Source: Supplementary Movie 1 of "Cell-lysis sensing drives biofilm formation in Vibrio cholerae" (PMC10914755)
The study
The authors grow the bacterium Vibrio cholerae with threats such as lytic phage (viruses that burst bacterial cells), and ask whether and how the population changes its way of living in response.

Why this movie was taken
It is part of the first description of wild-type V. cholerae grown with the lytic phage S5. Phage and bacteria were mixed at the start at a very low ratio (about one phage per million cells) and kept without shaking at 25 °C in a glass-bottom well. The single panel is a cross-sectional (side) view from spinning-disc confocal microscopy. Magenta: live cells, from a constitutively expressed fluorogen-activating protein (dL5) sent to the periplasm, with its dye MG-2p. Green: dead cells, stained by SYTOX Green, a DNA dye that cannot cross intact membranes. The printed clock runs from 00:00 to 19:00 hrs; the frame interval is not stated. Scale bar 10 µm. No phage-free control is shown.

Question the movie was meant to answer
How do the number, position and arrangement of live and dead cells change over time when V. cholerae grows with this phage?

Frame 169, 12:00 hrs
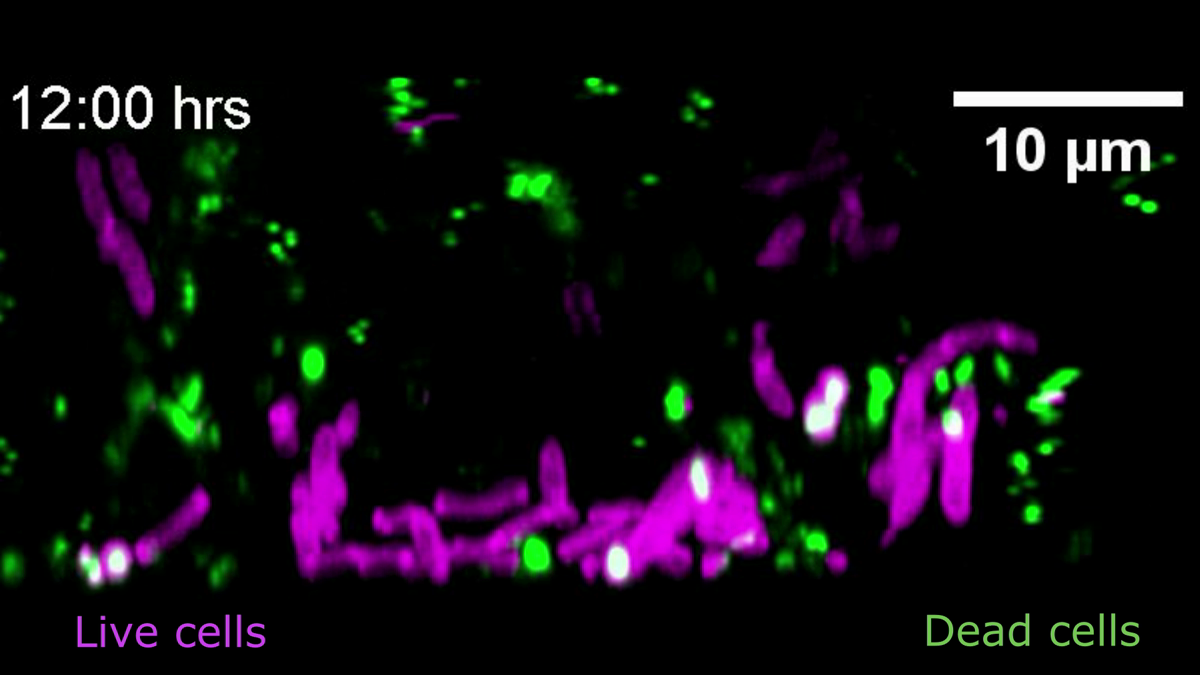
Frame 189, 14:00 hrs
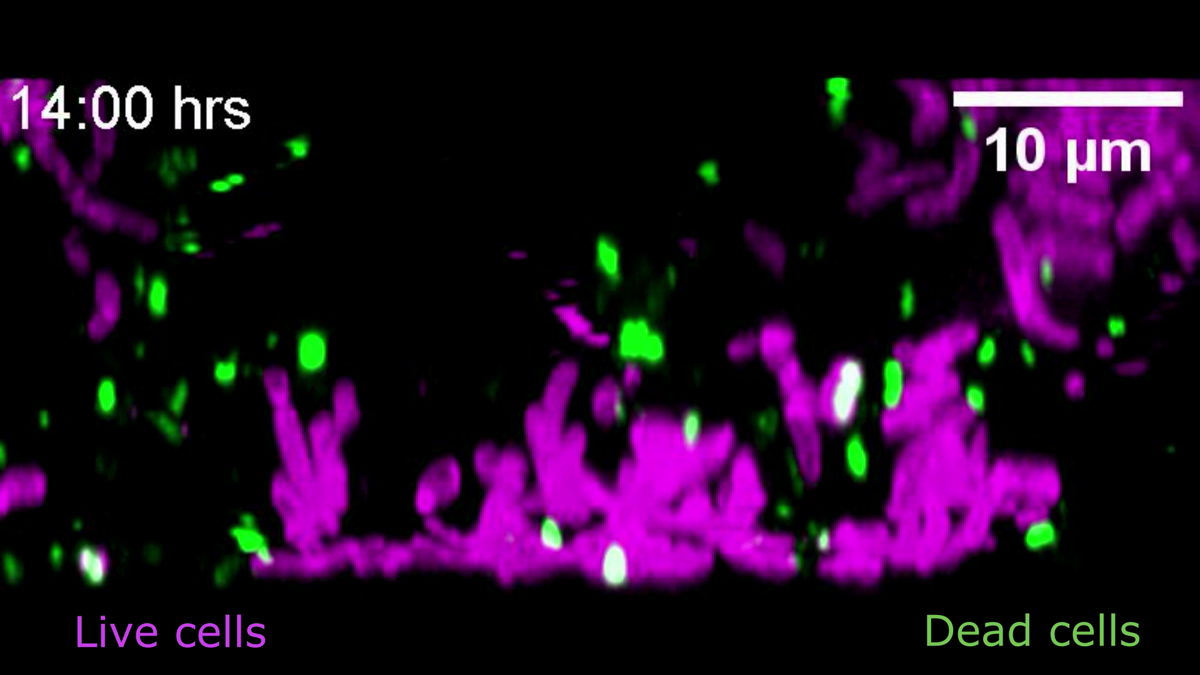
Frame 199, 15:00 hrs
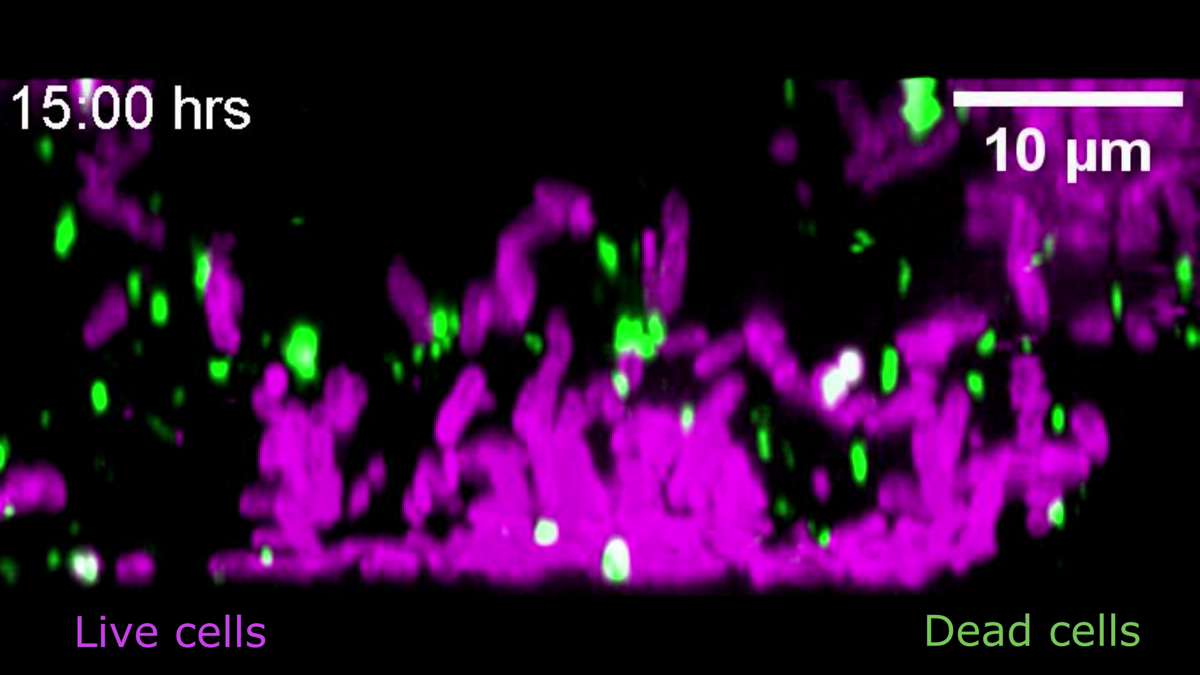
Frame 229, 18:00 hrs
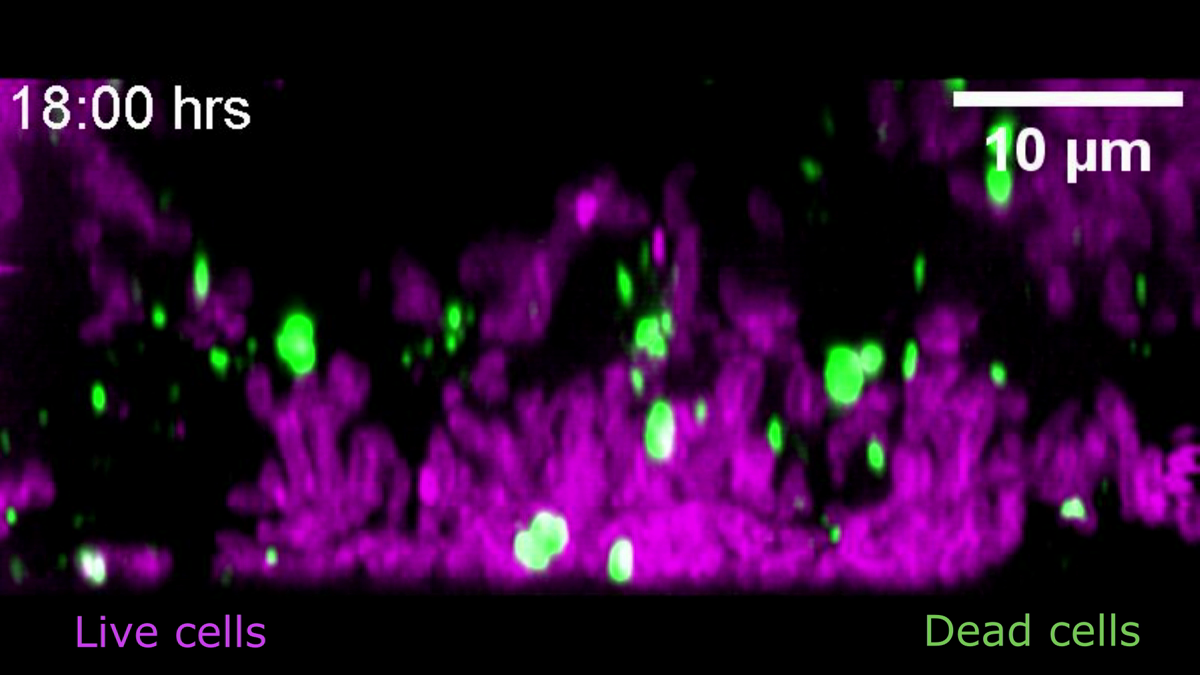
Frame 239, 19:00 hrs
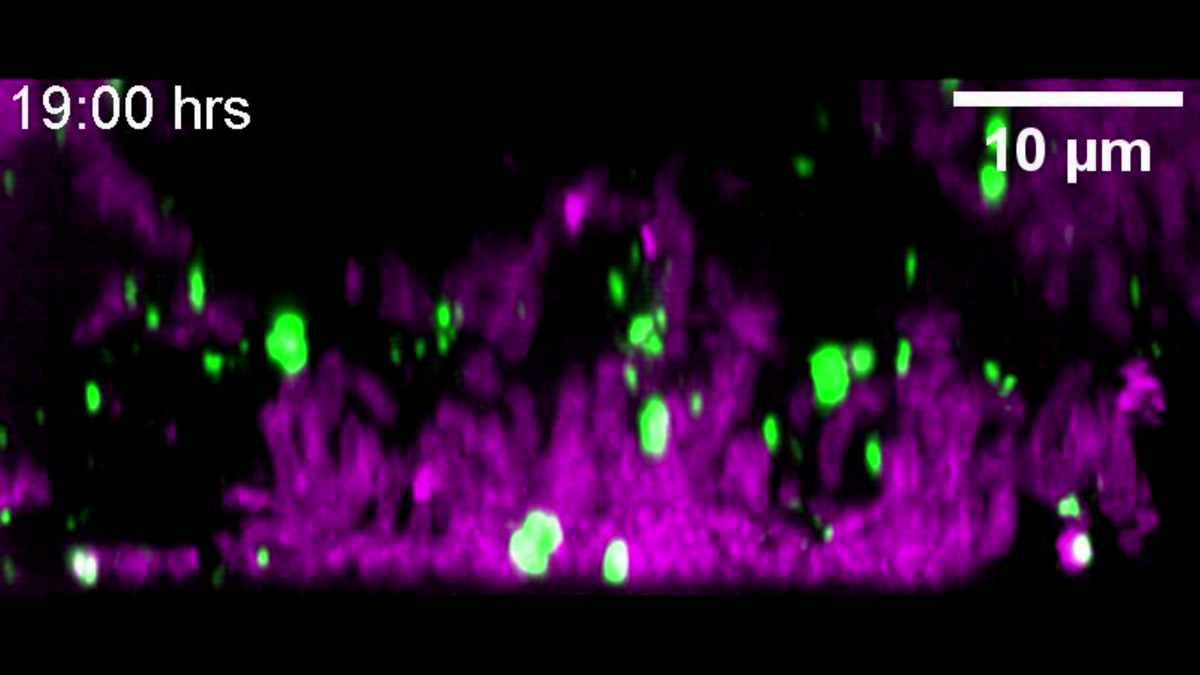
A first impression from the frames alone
Two adjoining dead cells stay double-labelled for about four hours, then lose dL5 at different times, only one swelling. Frames: both cells carry dL5 and SYTOX from 12:00 to 16:00. By 17:00 one has lost most dL5 and its SYTOX body is about three times larger in area, while its partner stays compact and double-labelled; the partner loses dL5 by 18:00 with little swelling. The pair sits largely apart from other cells, so overlap with live neighbours explains it poorly. Knowledge: dL5 is periplasmic and SYTOX needs a permeable inner membrane. Inference: inner-membrane failure and outer-envelope failure are separated by hours, and late envelope rupture may let the nucleoid expand. Late endolysin or spanin action, wall decay or enzymes from neighbours could be the trigger. The unequal timing in two cells sharing one microenvironment suggests a cell-intrinsic or chance step.

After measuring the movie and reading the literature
Two adjoining dead cells lose reporter at different times
Two neighbouring cholera bacteria in a phage-attacked culture carry both the live-cell and dead-cell colours for several hours, then lose the live-cell colour one image apart, and only one becomes a much larger green body; the movie cannot show whether that is real swelling, brighter staining or a new dead cell.

Three tests this claim needs could not be run: there is no outer-membrane marker, no z-stack to prove that the large body is the same cell, and no lysis mutant. What follows is therefore a description of two bodies in one movie.

Within a Vibrio cholerae biofilm regrowing after phage killing, two touching bodies near the arched bundle carry both the periplasmic reporter (dL5) and the dead-cell DNA dye (SYTOX). They are absent at 11:00, present from 12:00 and resolved as two at 16:00. The left body's magenta stays at 223-229 until 16:00 and is 64 at 17:00; the partner's stays at 230-249 until 17:00 and is 97 at 18:00. Live cells dimmed by only 17% and 11% over those steps. The left green footprint grows about threefold; the partner measures 618 px at 16:00 and 625 px at 19:00.

The count narrows the claim. Of four bodies that stayed double-labelled for at least five images, two lost dL5 and two, on the floor, kept it throughout. Of three bodies with an abrupt loss, one enlarged; another body enlarged without prior dL5. One floor body even gained magenta, and a SYTOX-only body acquired a magenta spot, so dL5 is not a one-way gauge of the envelope. Several bodies changed in the same 16:00-17:00 step, which speaks against a private, chance timer.

Display limits matter. The file is hourly stills, so the stagger is one interval. Fig. 1C shows the same field, and its '14 h' and '18 h' panels match movie 13:00 and 16:00, so durations are uncertain by an hour or so. Green is clipped; at the lower gain of Fig. 1C, SYTOX in the pair is a small pale core in a magenta envelope. Edges move outward at thresholds from 40 to 240 without steepening, which favours real growth, but 7-20-fold brightening with long tails could imitate it.

The most economical reading is two-step death: dye enters first, and the reporter is lost later (about 45%). A new dead cell covering the left one remains possible (about 30%), since a body of over 1,000 px appeared elsewhere at 17:00. Spanins, endolysins and neighbour enzymes are untested.

The paper does not discuss the pair in the passages read, and its phage-free control shows almost no SYTOX. Ordered envelope breaching, with spheres bounded by an intact outer membrane, and uneven decay of stained cells are known. What is left as new is the hours-long reporter retention in two phage-exposed cells: a lead, not a result. The raw z-stacks would settle replacement.

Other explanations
1. Replacement or overlap, about 30%: a newly dead cell lies on or displaces the left cell at 17:00. For: a large SYTOX body appears with none there before (657,428: absent 13:00-16:00, 1,097 px at 17:00); a live cell adjoined the pair's underside at 16:00. Against: the compact bright-magenta cell should still show unless it also moved; the centre stays within a few pixels. It does not explain the partner's own loss.
2. SYTOX brightening on a clipped display instead of swelling, about 40% for the size change only. For: interior clipped; bodies look smaller at the lower gain of Fig. 1C; about 7-20-fold brightening with exponential tails could mimic the shift (my calculation). Against: edges move out 4-8 px left and 8-15 px vertically at every threshold from 40 to 240 without the steepening a Gaussian blur predicts.
3. Loss of MG-2p binding or fluorescence (dye displacement, protein degradation) without outer-membrane rupture, about 15%: not separable with two channels.
4. Overlap with live neighbours giving the double label, about 5%: the pair is brighter in magenta than its surroundings.
5. Bleaching or display change, under 5%: live magenta fell 11-17% against 61-72%.

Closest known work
Nearest: PMC10865782 (opened): lambda holin, endolysin and spanins breach inner membrane, wall and outer membrane in order; spanin mutants end as spheres bounded by an intact outer membrane. Same: a permeable inner membrane with outer membrane retained is a known state. Differs: E. coli, engineered, no periplasmic reporter with SYTOX.
PMC5007472 (opened): time-resolved PI plus counterstain in single bacteria; dead cells with rapid dye loss beside ones with constant dye; a 'dead to lytic decay' transition. Same: uneven late decay of already stained cells. Differs: cytoplasmic counterstain, no phage.
PMC8289217 (opened): T7-infected E. coli mostly round up before lysis (106/118). Differs: rounding before lysis, not hours after dye entry.
PMC7182436 (opened): ICP1 lysis inhibition in V. cholerae. Differs: bulk optical density, different phage.
PMC4834629 (abstract only): explosive lysis in P. aeruginosa biofilms.
Left as new: hours-long retention of a periplasmic reporter in SYTOX-positive V. cholerae after phage killing, then loss one image apart, in 2 cells. My searches found no such report.

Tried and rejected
Bleaching or frame-wide display change: rejected. Green bleed into red: rejected. Bloom as the cause of enlargement: five thresholds argue against Gaussian bloom but do not exclude strong brightening with long tails. A general link between dL5 loss and enlargement: rejected; 1 of 3 losers enlarged, and one body grew without prior dL5. dL5 loss as the usual fate of double-labelled bodies: rejected, 2 of 4 long-labelled bodies kept it. Cell-intrinsic or chance timing: not supported; several bodies changed in the same 16:00-17:00 step. Watershed tracks were unreliable where the pair touched and picked up scale-bar text; manual centres were used. Other movies: brightfield.

